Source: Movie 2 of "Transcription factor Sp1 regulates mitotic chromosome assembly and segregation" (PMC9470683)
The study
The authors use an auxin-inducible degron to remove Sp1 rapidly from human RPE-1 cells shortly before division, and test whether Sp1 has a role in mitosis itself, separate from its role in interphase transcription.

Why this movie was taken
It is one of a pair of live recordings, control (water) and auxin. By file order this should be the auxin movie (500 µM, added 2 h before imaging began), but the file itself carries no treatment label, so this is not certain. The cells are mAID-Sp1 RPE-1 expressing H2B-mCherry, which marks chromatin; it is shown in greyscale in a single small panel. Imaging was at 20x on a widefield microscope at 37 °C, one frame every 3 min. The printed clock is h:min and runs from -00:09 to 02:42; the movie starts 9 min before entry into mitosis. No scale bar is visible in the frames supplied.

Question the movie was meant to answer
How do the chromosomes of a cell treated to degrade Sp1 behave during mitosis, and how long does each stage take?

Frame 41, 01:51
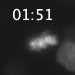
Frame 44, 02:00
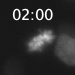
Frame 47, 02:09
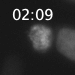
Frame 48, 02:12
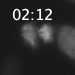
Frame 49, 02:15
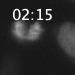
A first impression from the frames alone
The bar-like plate becomes disordered just before anaphase. Seen: a bar at 02:00, a three-lobed ragged mass at 02:06, a broad granular disc at 02:09 and two separate masses at 02:12. Sisters part within 6 min of an array that does not look like a plate. Established: APC/C must degrade securin and cyclin B for some minutes after checkpoint satisfaction before cohesin is cleaved. Inference: the cell had probably committed to anaphase by about 02:00, so the disorder may have developed after commitment, for example through loosening cohesion, changing kinetochore forces or a rotating spindle. Alternatively the checkpoint was weak and let anaphase start with misaligned chromosomes. Tilt could produce part of the appearance.

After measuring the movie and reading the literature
Chromosome plate probably turns before anaphase
In the one Sp1-depleted cell filmed, the bar of lined-up chromosomes looks ragged and then disc-shaped just before the chromosomes part; it clearly turns in the image plane, and tipping away from the camera is the likeliest reason it looks broader, but a flat movie cannot rule out real loosening.

What could not be tested. No z-stack, spindle poles, centromeres or cyclin B/securin reporter exist for this movie, so tilt versus real thickening, and the time of commitment, cannot be settled. The case is one event in one auxin cell; the one control cell does not show it.

What is seen. The chromosome mass goes from a bar at 02:00 to a notched broader mass at 02:03-02:06, a disc at 02:09 and two masses at 02:12; minor/major ratio 0.51 to 0.88. Fig. 3b prints the same cell as 2 h auxin. The long axis turns 33, 55, 69 degrees into the roughly 95 degrees implied by the sister axis. In-plane turning is therefore measured.

Is it disordered? Texture contrast does not rise (0.117, 0.123, 0.107, 0.099), whereas moving even two simulated pieces off the bar raises it to 0.135. Sharp scattered chromosomes are thus unlikely; blurred loosening could be missed. Solidity is flat but a weak test.

Is it a preserved plate turning? A control with ten unrelated plate images cut this evidence down. Rotation plus mild stretch beats all ten for 02:03 to 02:06 (0.945 versus at most 0.917), but not for 02:00 to 02:03 (0.918 versus 0.921) or 02:06 to 02:09 (0.886 versus 0.916). One of three steps is positive. The 02:09 disc is shorter and smoother than rigid tilt predicts, and lacks the hole of earlier broad views; overlapping early-anaphase masses fit it as well.

Context. The same cell swung about 100 degrees in 9 min at 00:48-00:57 and changed from broad to narrow at 01:42-01:51, so turning is not peculiar to the minutes before anaphase. The control plate stays edge-on in 12 of 12 frames.

Explanation. Rotation with partial tilt remains likeliest (about 65%); tilt itself is inferred. Loosened cohesion, weak checkpoint and bending are not excluded. That the cell had committed by 02:00 is reasoning from APC/C timing, not observation.

Source and literature. The paper reports delay, apparent monopolar spindles and misalignment, not rotation; Figs 2, 5 and ESM 2, 4 do not bear on live plate shape. The closest paper, PMC6320846, describes aligned chromosomes that appeared to disperse again but lay on a tilted spindle. PMC4619738 shows z-rotation with delay; PMC3149067 shows cohesion-loss scattering with long arrest.

Verdict. A real change of outline, most likely an instance of a known effect, and a caution against reading plate order from 2D widefield; low interest.

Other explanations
1. Real loosening after commitment (cohesion loss, changed kinetochore force). For: broadening precedes separation; two of three steps are unmatched by rotation. Against: no chromosome is seen leaving the mass and texture does not rise. Commitment time is unmeasured (no cyclin B, securin or centromere marker). About 13%.
2. Weak checkpoint, anaphase with misaligned chromosomes. For: the paper reports misalignment (Fig. 3g, about 14% of MG132-arrested cells) and reduced Aurora B (Fig. 5e). Against: NEBD to separation is 132 min here versus about 69 min mean in auxin (Fig. 3d), and a bar is present in 4 of 4 frames 41-44. About 10%.
3. Bent or buckled plate while turning. For: the notch in 45-46. About 9%.
4. Artefact (focus, drift, splice, bleaching). Against: checks. Under 3%.
Frame 47 alone: early anaphase with overlapping sisters is about 50%; compatible with any of the above. Control sisters are 16.9 px apart in their first split frame and these are 16.0 px at 02:12, so onset was probably within about 3 min.

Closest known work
Nearest: PMC6320846 (passages read). HeLa S3 with VEGFR inhibitors: aligned chromosomes 'appeared to disperse again' but were not dispersed; the spindle axis was not parallel to the optical section. Same appearance and same suspected reason, proven there by pole staining. Left as new here: only one RPE-1 cell after Sp1 degradation, and the minutes just before anaphase, with tilt unproven.
PMC4619738 (passages read): BAG3/HSPB8 depletion gives xy and z spindle rotation with delay in HeLa-H2B; about 20% of controls rock.
PMC3149067 (passages read): scattering by cohesion loss, with spindle rotation after it. NEBD to scattering 44-360 min, so 132 min here does not exclude it; but those cells stay in mitosis at least 8 h without normal anaphase, whereas here two masses part within 6-9 min.
PMC5839792 (passages read): frog epithelial spindles rotate and oscillate before anaphase.
PMC7803464, PMC5474744: seen in searches, not opened.

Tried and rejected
My first reading that rotate-and-stretch matches prove an intact plate was withdrawn for 44->45 and 46->47: unrelated plates fit as well. Solidity as a disorder test was downgraded after the simulation, although it does fall for the prometaphase ring (0.80) and splitting control sisters (0.73). Early-anaphase fit to frames 43-46 gave only 0.78-0.82 and is rejected there; for 47 it is undecided. The two-component separation fit failed in frames 47 and 52 (clock digits), and the clock mask removes signal in 50-51, so post-anaphase distances (14.4 px at 02:15, about 11 px later; control 29-35 px) are only a hint. A search for Sp1 with mitotic alignment found no closer report.

